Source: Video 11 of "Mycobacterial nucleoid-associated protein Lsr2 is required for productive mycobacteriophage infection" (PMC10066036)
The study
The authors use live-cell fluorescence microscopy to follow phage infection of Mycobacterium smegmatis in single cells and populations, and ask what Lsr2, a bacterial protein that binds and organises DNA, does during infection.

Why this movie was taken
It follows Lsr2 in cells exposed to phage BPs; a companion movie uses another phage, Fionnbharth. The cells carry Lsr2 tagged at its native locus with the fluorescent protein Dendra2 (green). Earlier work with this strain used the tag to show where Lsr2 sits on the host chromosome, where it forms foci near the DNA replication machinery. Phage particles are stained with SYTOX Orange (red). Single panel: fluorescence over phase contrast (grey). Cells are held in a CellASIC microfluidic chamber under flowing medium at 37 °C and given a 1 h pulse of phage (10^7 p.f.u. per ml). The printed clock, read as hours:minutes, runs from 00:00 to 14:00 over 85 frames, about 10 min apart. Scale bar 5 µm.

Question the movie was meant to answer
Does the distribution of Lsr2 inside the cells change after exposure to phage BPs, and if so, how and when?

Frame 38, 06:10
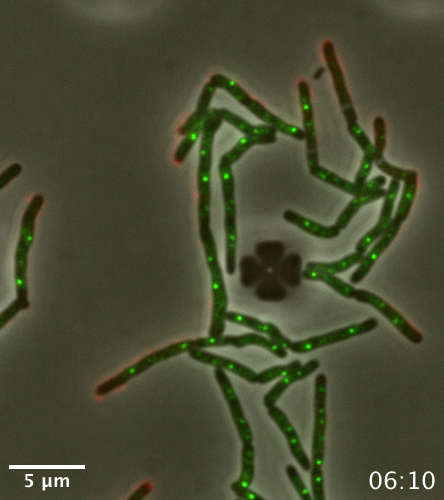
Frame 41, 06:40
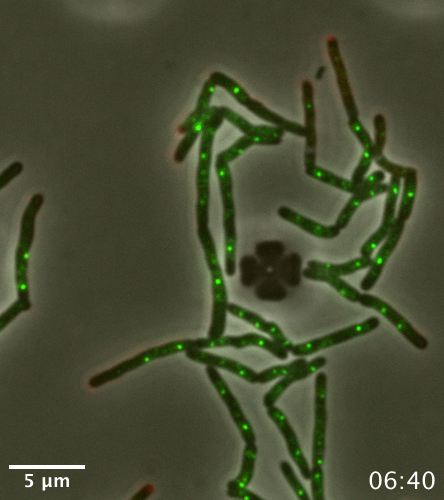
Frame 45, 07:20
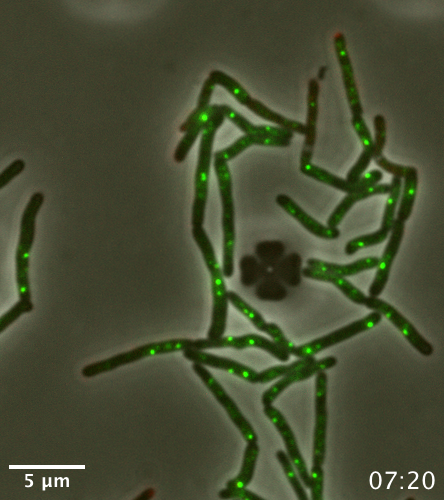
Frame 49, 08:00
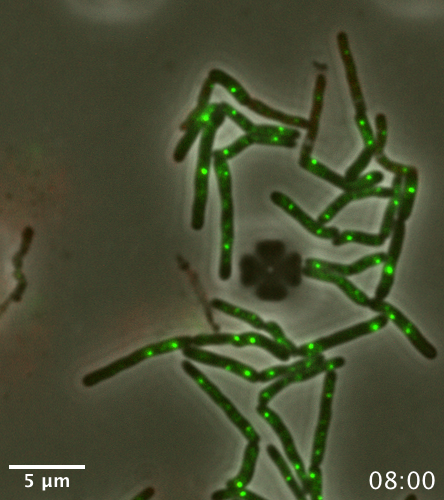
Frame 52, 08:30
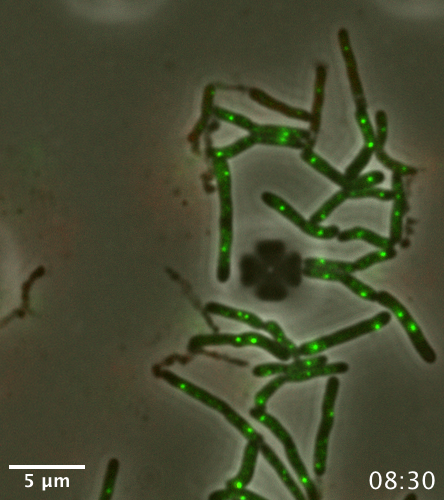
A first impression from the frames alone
A single Lsr2 focus enlarges in an emptying cell body before lysis: host chromosome, or a compact phage replication zone?. Seen: from about 06:30 several cells that later burst hold one unusually large, bright Lsr2 focus while the rest of the body darkens. The notes record the signal nearly doubling over about two hours in two of them. Ordinary pre-phage foci flicker and split but do not strengthen steadily. The notes favour Lsr2 staying on the host chromosome. The frames fit equally well with Lsr2 leaving minor host sites and gathering on one compact body of replicating BPs DNA. A redistribution would then be hidden because it keeps the shape of a normal focus, so counting foci cannot exclude it. More Lsr2 loading at a stalled host replisome is a third option.

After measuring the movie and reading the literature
Lsr2 gathers onto brightening foci in some cells
In one movie of bacteria infected by phage BPs, 7 of 18 traced cell stretches drew the DNA-binding protein Lsr2 onto one or two brightening spots while more of the cell emptied, and all seven burst soon after; this may be host DNA contracting, but no DNA was imaged.

Two things come first. The central test of mechanism, a host-DNA or phage-DNA marker, cannot be run on these files. And a wider count narrowed my own first claim.

The first reader described an Lsr2 focus that grows while the cell darkens. In the long kinked rod this is plain: between frames 37 and 47 the focus gains about 2.6-fold along the axis, weak spots travel inward with the haze, and in the upper half two foci fuse. I first read five such cells as typical. They were the clearest ones. Tracing 18 stretches from phase images, 7 showed both a brighter focus and a clearly longer dark stretch, against 1 of 12 before phage (p=0.10). Leaving out the five picks, it was 2 of 13, no different from pre-phage. An automatic test around unselected foci also found nothing, but it failed to detect cells where the emptying is visible, so it counts neither way.

What survives is smaller. Focus brightening is fairly common: 13 of 18 stretches gained at least 20%, against 3 of 12 before phage, with median changes of 1.54 and 1.07 (p=0.021). Brightening with emptying belongs to a subset, and that subset dies early: all seven burst or collapsed by frame 55, as did five others, while none of six longer-lived stretches showed it. That link was noticed afterwards and rests on one colony. One cell at the left edge burst without any focus rise.

For these seven, the likeliest reading is a host chromosome contracting with Lsr2 still attached, about even odds. Lsr2 foci and haze lie within the nucleoid in uninfected cells, and this nucleoid can compact under a drug. A compact phage replication body, or extra Lsr2 loading at a stalled replisome, remains possible; the second fits the six stretches that brighten without emptying. Slight focus drift cannot produce the emptying.

The companion movie with Fionnbharth shows bright foci vanishing into broad patches, so the paper's main contrast holds. Its text says such redistribution does not occur with BPs, and the video legend says foci appear to stay with the host replication machinery. Fig. 5b shows the brighter foci at 07:20 without comment.

Host-nucleoid condensation before lysis is known from coliphage Tiny, with mock controls. Left as new is a possible mycobacterial instance in 7 of 18 stretches. A mock chamber, repeat fields, HupB and a labelled BPs genome would settle it.

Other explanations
1) Lsr2 moves from minor sites to one compact BPs replication body: 0.2. For: late timing, near-constant total. Against: foci pre-exist and weak spots move inward in the two kymographed rod halves. Not excluded: no phage-DNA marker.
2) More Lsr2 loading at a stalled host replisome without chromosome contraction: 0.12. For: focus rise is commoner (13 of 18) than rise plus emptying (7 of 18), which fits a focus-only change in 6 of them. Against: inward-moving haze in the seven.
3) Ordinary variation plus my selection: 0.1 for the contraction. For: the unpicked set does not differ from pre-phage, and 1 of 12 pre-phage cells meets the rule. Against: size of change in the thick rod (dark 0.15-0.50) and the link to early lysis (7 of 12 against 0 of 6, post hoc).
4) Host DNA degradation leaving Lsr2 aggregates: 0.05.
5) Optics, display, bleaching: 0.03. Green in pillar and background is flat; pillar sharpness rises at f38-46 (3.2-3.3) and could sharpen foci slightly, but it falls back by f48-54 while the thick rod stays empty.
A medium-switch effect lacks a mock control; S10 survivors look ordinary.

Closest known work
PMC13340011 (opened), nearest: coliphage Tiny in E. coli, DAPI nucleoids condense progressively to lysis, with mock controls. Same: host DNA condensing before lysis. Left as new here: a possible instance in M. smegmatis with BPs, seen through Lsr2 in living cells, in 7 of 18 stretches of one field, without a DNA marker.
PMC6761567 (opened): nalidixic acid compacts the M. smegmatis nucleoid; drug, not phage.
PMC7858621 (opened): Lsr2 foci and haze in the nucleoid, uninfected cells.
PMC7589130 (opened): phiKZ rearranges the Pseudomonas nucleoid; pseudo-nucleus phage.
PMC10066036 (source, opened): Fionnbharth disperses Lsr2 foci; BPs said not to.

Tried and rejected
1) My earlier '5 of 5 hand-traced cells' was a selected set; tracing the rest gave 2 of 13. General contraction is withdrawn.
2) Unselected ring test around linked foci: focus up with haze down in 9 of 37 post-phage and 4 of 21 pre-phage, p=0.75; haze p=0.87. Its positive control failed: haze fell in only 1 of 6 foci from cells I can see emptying, partly from leakage into touching cells. It therefore counts neither way.
3) Fraction of field signal in foci: flat, 0.24-0.27.
4) Lsr2-dark share of skeletons rises with BPs (0.18 to 0.28) but also late in S10, so voids alone are not specific.
5) 80% width rises, not falls, in the thick rod at first (two separated foci).
6) Linked-focus rise: p=0.028 and p=0.012, but f22-32 already drifts up (1.23 in a check, 1.16).
7) Right chain f49 dropped: another cell's focus overlaps. 'Lsr2 is moved, not made' softened, as totals vary by -4 to +26%.
Post-phage axes were drawn on phase images but after I had seen the fluorescence, so tracing was not blind. Neighbouring stretches of one colony are not independent.

